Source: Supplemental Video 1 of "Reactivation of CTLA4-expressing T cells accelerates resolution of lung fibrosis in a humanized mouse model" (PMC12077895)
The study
The authors examine the immune checkpoint protein CTLA4 in human fibrotic lung and in mice carrying a humanized CTLA4 gene, whose lungs are injured with two doses of bleomycin. They test what the anti-CTLA4 antibody ipilimumab does, including on CD8+ T cells cultured with senescent lung cells.

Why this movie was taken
It is a representative live view of the ex vivo coculture. Both cell types come from bleomycin-injured mice. Green is SPiDER-β-GAL, reporting senescence-associated β-galactosidase activity in lung cells; the methods describe sorted β-GAL+ fibroblasts for this kind of imaging, the caption says lung cells. Red is a dye labelling the CD8+ T cells. Both are overlaid on a grey transmitted-light image from an IncuCyte live-cell imager. Single panel. T cells and β-GAL+ cells are stated as 1:2. Cultures were made with or without ipilimumab; which condition this is is not stated. The printed clock runs from 0 h to 15 h 40 min, about 20 min per frame. No scale is given.

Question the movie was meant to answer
How do CD8+ T cells and β-GAL+ lung cells behave when cultured together, and do the β-GAL+ cells change over time?

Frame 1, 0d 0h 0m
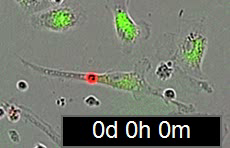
The culture puts CD8+ T cells against senescent lung cells, probably fibroblasts, to ask whether the T cells recognise and eliminate them. Senescent cells build up lysosomal β-galactosidase, which converts SPiDER-β-GAL into a fluorescent product that binds nearby proteins and stays in the cell. A CD8+ T cell normally reads peptide on MHC class I, and if activated it can kill through perforin and granzymes or Fas ligand, over minutes to hours. CTLA4 restrains T cells mainly by competing with CD28 for CD80/CD86, and ipilimumab blocks it; whether the antibody is present here is not stated.

At the start, the β-GAL+ cells look alive: they are attached and spread, with intact outlines and granular signal around the nucleus, as expected for lysosomes. Their β-GAL signal varies, and it is weaker in the long spindle-shaped cell than in its three neighbours. One compact, strongly labelled CD8+ T cell already sits on that cell's tapering process, close to the cell body. This shows contact, or at least overlap, but not an immune synapse or killing. A knobbly clump on another thin cell also carries faint T cell dye, so it may be a dying T cell or its remains. The unlabelled round bodies and dark clusters nearby may be dead or poorly labelled cells, so some death may predate the recording.

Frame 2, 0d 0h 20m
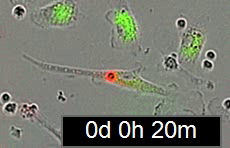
The CD8+ T cell has kept its contact and moved along the spindle cell from the tapering process to the cell body, where it now sits beside the nucleus. The spindle cell shifted too, but the T cell advanced farther than the nucleus did, so cell drift alone does not explain the approach. The T cell was probably crawling and scanning the surface, although it stayed round rather than showing the elongated shape typical of a fast-crawling T cell; being carried on the spindle cell's moving surface is also possible.

The spindle cell is alive and remodelling: its body has drawn out into a taper away from the T cell, and its β-GAL+ granules have spread into it. Signal in the T cell dye channel now reaches slightly beyond the T cell into the nearby granules, and small spots of it lie beside the contact. These could be T cell extensions, transferred material or optical spillover. No blebbing or collapse has followed, so killing is not shown.

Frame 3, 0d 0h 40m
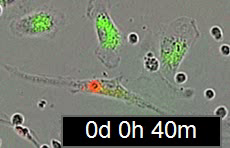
The CD8+ T cell has stopped advancing and stays beside the spindle cell's nucleus. The whole field shifted, but allowing for that the pair barely moved relative to each other, so the contact has now lasted at least 40 minutes. That would fit a stable adhesion or synapse, but a passive hold is also possible. The spots of T cell dye beside it persist, still unexplained.

The spindle cell shows no sign of a lethal hit: its taper has lengthened and its β-GAL+ granules remain inside. Two neighbours have pushed out broad, thin lamellae that are nearly free of granules, probably by actin assembly at the edge, while their lysosomes stay near the nucleus. These β-GAL+ cells are alive and remodelling.

Several unlabelled round cells have changed places relative to the attached cells, so they are crawling or floating loosely. The dark cluster beside the far β-GAL+ cell still holds together as one rounded, knobbly body, so it could be a blebbing, dying cell or a rounded cell that has not yet spread.

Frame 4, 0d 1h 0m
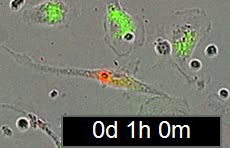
The CD8+ T cell is still parked beside the spindle cell's nucleus: once the field's shift is allowed for, it has scarcely moved, so contact now lasts at least an hour. The spindle cell's granular cytoplasm has changed, with signal in the T cell dye channel now overlapping the β-GAL+ granules more evenly. Dye or membrane passing from the T cell, followed by uptake into lysosomes, could explain this; so could spillover or lipofuscin-like autofluorescence. The dye-speckled clump that lay on another thin cell is now strung along that cell, so T cell material may be attaching to more than one lung cell.

The spindle cell has also drawn its granules back from the far taper, leaving a thinner process and a fuller body. It is remodelling without blebbing or rounding, so this is not yet injury.

The middle β-GAL+ cell has widened its lamella, and an unlabelled round cell now lies over it. The knobbly body beside the far cell has a smoother outline and looks like one round, granular cell, so it is probably intact.

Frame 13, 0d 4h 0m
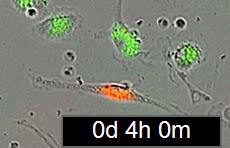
The spindle cell has probably taken up T cell material, perhaps the whole CD8+ T cell. The compact labelled body kept its outline beside the nucleus until about 2 h 20 min, then lost it, leaving a small dark core by 4 h while its dye filled the granular cytoplasm. Engulfment with lysosomal breakdown would explain this, as would T cell death and uptake of leaked dye; in other cultures, ordinary tissue cells including fibroblasts engulf dead cells (PMC6695441). Dye signal over the spindle cell roughly doubled, so simple spreading is not enough: dye may brighten on release, more may have been taken up, or display clipping may hide the T cell's true brightness. The long contact may therefore have been uptake, and the still-attached spindle cell shows no lethal hit. An unlabelled round cell has been on it since about 3 h.

The middle cell acquired dye too: a loose dye-bearing body lay near it at 2 h 20 min, and dye spots sat among its granules from 3 h. It has pulled back its broad lamella.

Beside the far cell, the round granular body spread by 1 h 40 min into an elongated β-GAL-negative cell that moved along its edge. That cell's body is now gone, leaving branched strands, and the far cell has rounded, with dark vesicles or small blebs. This could be early injury or a reversible retraction.

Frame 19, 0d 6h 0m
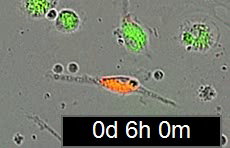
The β-GAL+ cells are diverging. The upper neighbour that was still spread at 4 h has withdrawn its lamella and rounded into a compact, bright-rimmed sphere, so it has probably lost most of its adhesion. That could be early death or detachment; division is unlikely in a senescent cell. It shows no blebbing yet, and its retained β-GAL signal does not prove viability, because the product binds proteins. A small unlabelled cell that had sat for hours on a rounded β-GAL+ cell at the field's edge now reaches it, but only after it had rounded.

The far cell has respread a thin lamella, so its rounding at 4 h was reversible. Since 4 h 40 min a compact round body has stood out within its β-GAL+ region, beside the nucleus. It appeared soon after the β-GAL-negative neighbour lost its body, so engulfment is possible, but a dense lobe of the cell's own lysosomes would look similar. The neighbour's strands were replaced by a granular, fragmented body at 4 h 20 min, so that cell probably died.

The spindle cell remains attached and keeps T cell dye in its granules, although its far process has shortened. What is probably the same unlabelled round cell has crossed its body and stayed in contact throughout; without label it cannot be called a T cell.

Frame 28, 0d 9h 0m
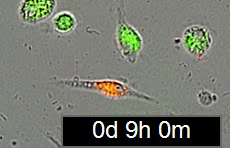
The spindle cell appears to be surviving both its load of T cell material and a prolonged contact. It remains attached with both processes nine hours into the culture. The unlabelled round cell stayed on its body until 7 h 40 min, almost five hours after arriving, then dwindled to a small dark body at 8 h and was gone by 8 h 20 min. It could have left between frames or been taken up and broken down. T cell dye still overlaps the β-GAL+ granules in a patchier pattern and is about a quarter weaker than at 6 h. β-GAL signal fell almost as much, so bleaching or cell shrinkage may contribute as well as lysosomal breakdown. Bright vesicles line the base of one process, probably vacuoles from endolysosomal processing or stress.

Other small round unlabelled cells have almost vanished from the field since 7 h 40 min; whether they died, were taken up or drifted away is not visible.

Other β-GAL+ cells look less stable. The rounded upper neighbour flattened somewhat by 8 h, then contracted again into a bright-rimmed sphere, so its rounding at 6 h was not irreversible collapse. The far cell has again lost its lamella, and a small spot of T cell dye has just appeared at its edge, perhaps a T cell fragment. The middle cell keeps its long process but carries a cluster of β-GAL-poor vesicles, either blebs or adherent debris. Killing remains unproven.

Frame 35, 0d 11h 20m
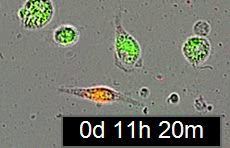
The attached β-GAL+ cells are persisting without a clear kill, while small unlabelled cells and debris pass among them. The spindle cell remains elongated and keeps its T cell dye, now about a third weaker than at 6 h. Its far process has become thinner and paler, and dark vesicles dot its granular cytoplasm, consistent with continued endolysosomal processing or mild stress; the bright vesicles in its other process have become less distinct.

The upper neighbour flattened somewhat by about 11 h, then contracted again. This fits cycling adhesion and contractility better than steady progress toward death. The middle cell has pushed a thin, β-GAL-poor lamella from its blunt end, so it is still remodelling; a dye-bearing speck lay against it at 11 h.

The T cell dye spot left the far cell's edge by 10 h 40 min, so that contact was transient. Dye-bearing specks now lie free in the medium, probably T cell fragments. A dark unlabelled round cell touched the far cell at 10 h 20 min and had separated by 11 h; a paler one touches it now, and neither can be identified. The granular β-GAL-negative body has broken into loose fragments, as expected of a dead cell.

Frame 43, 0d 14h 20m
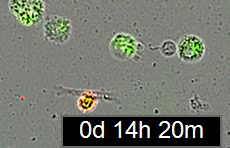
The β-GAL+ cells are now probably dying one after another. The middle cell went first: between 11 h 40 min and 12 h it lost its long process and shrank to a compact, bright-rimmed body, its β-GAL+ area falling by roughly 40%. By 12 h 40 min it had swollen with a clear, granule-free bulge and its signal had weakened, suggesting membrane ballooning. The spindle cell's body then shortened and had rounded by 13 h, leaving its two processes as pale remnants. It became a knobbly-edged sphere with coarse dark clumps, still holding T cell dye and β-GAL signal. This resembles apoptotic contraction, though no death marker confirms it. The survival I inferred at 9 h was temporary.

The upper neighbour had a spiky, probably blebbing margin at 13 h 20 min, then swelled, lost its bright rim and dimmed by 14 h, as expected if its membrane failed and contents leaked. This corrects my reading of harmless adhesion cycling.

No intact labelled CD8+ T cell touches any of them. In other work on transformed fibroblasts, death followed T cell binding by about two hours, and sublethal hits from several T cells could add up (PMC8410835). The labelled contact here ended long before, so it explains these deaths poorly. Later hits by poorly labelled cells remain possible, but so does culture, dye or light stress.

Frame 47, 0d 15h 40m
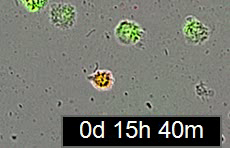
The far β-GAL+ cell has now gone through the same probable death sequence as the upper neighbour. It contracted to a knobbly, intensely labelled body by 14 h 40 min, kept blebbing at 15 h, then swelled, lost its bright rim and dimmed by 15 h 20 min. This fits actomyosin-driven apoptotic blebbing followed by membrane failure, although another lytic death is possible.

The pale unlabelled round cell that had stayed at or near its edge for about three hours was touching it at 14 h 20 min, just before contraction, then separated and moved away. A poorly labelled T cell releasing a dying target would fit, but so would a dead cell or loose debris floating off.

The spindle cell repeatedly changed lobes before compacting again, and its process remnants have shrunk to short stubs. It still retains T cell dye and β-GAL signal, suggesting active blebbing before full rupture. The upper neighbour stays dim and unresponsive, while the middle cell remains rounded.

Thin rods and threads lie free. A few were already present by 9 h, before these cells lost their processes, so torn processes cannot explain all of them, and microbial contamination cannot be excluded. The movie therefore supports late β-GAL+ cell death, not its cause.

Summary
CD8+ T cells can kill targets through granules or death receptors, while senescent lung cells retain SPiDER-β-GAL product around their lysosomes. At 0 h the β-GAL+ cells were attached and spread, and one labelled T cell sat on the weakly β-GAL+ spindle cell. It moved to the cell body by 20 min and kept its outline there until about 2 h 20 min. By 4 h it was gone and its dye filled the spindle cell's granular cytoplasm, so that cell probably engulfed it or took up its remains. The middle cell gained a little dye from 3 h. A β-GAL-negative cell crawling along the far cell collapsed by 4 h 20 min. An unlabelled round cell stayed on the spindle cell from about 3 h to 7 h 40 min, and few such cells remained in the field afterwards. Through 11 h 20 min the spindle cell stayed attached, while its neighbours withdrew and respread lamellae or rounded and partly flattened, as living, contractile cells can. Probable death came late and in sequence: the middle cell collapsed at 12 h and ballooned by 12 h 40 min, the spindle cell rounded by 13 h, the upper neighbour blebbed at 13 h 20 min and dimmed by 14 h, and the far cell did the same from 14 h 40 min to 15 h 20 min.

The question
The movie answers this partly. One CD8+ T cell made a contact lasting over two hours, but by 4 h the T cell, not its partner, had disappeared. The β-GAL+ cells clearly changed: they were spread at 0 h and 40 min, partly rounded at 6 h and 11 h 20 min, and all rounded, collapsed or dim by 15 h 40 min. Probable death is supported. The caption calls this CD8+ T cell-mediated killing, but no intact labelled T cell touched a dying cell, although unlabelled round cells, one of them beside the far cell before it collapsed, could be poorly labelled T cells. Without the treatment's identity, a culture lacking T cells or a death marker, the movie cannot show an ipilimumab effect.

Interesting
First, the spindle cell may have consumed a T cell, since T cell dye moved into its granules before 4 h and stayed, weakening, to the end. Uptake of T cell material is fairly likely; engulfment of a live cell is a guess. Senescent tumour cells engulf whole neighbours (PMC9632905), so senescent lung cells might remove T cells the same way. Dye signal over the cell roughly doubled during uptake, so dye release from a quenched state or further uptake is also possible. A pH-sensitive T cell label, confocal sections, a lysosome marker and actin inhibition would test this.

Second, four neighbouring β-GAL+ cells collapsed within about three and a half hours, after long reversible rounding. I am confident of the timing but not the cause: soluble T cell factors, accumulated sublethal hits, light stress or contamination, given the free rods. T cell-free and transwell cultures, caspase and membrane-permeability dyes, and sterility checks would separate these.

Third, β-GAL signal dimmed when cells swelled but persisted in the compact spindle cell. Signal loss may therefore report membrane failure rather than reduced senescence, moderately likely; simultaneous permeability dye and β-GAL imaging would test it.

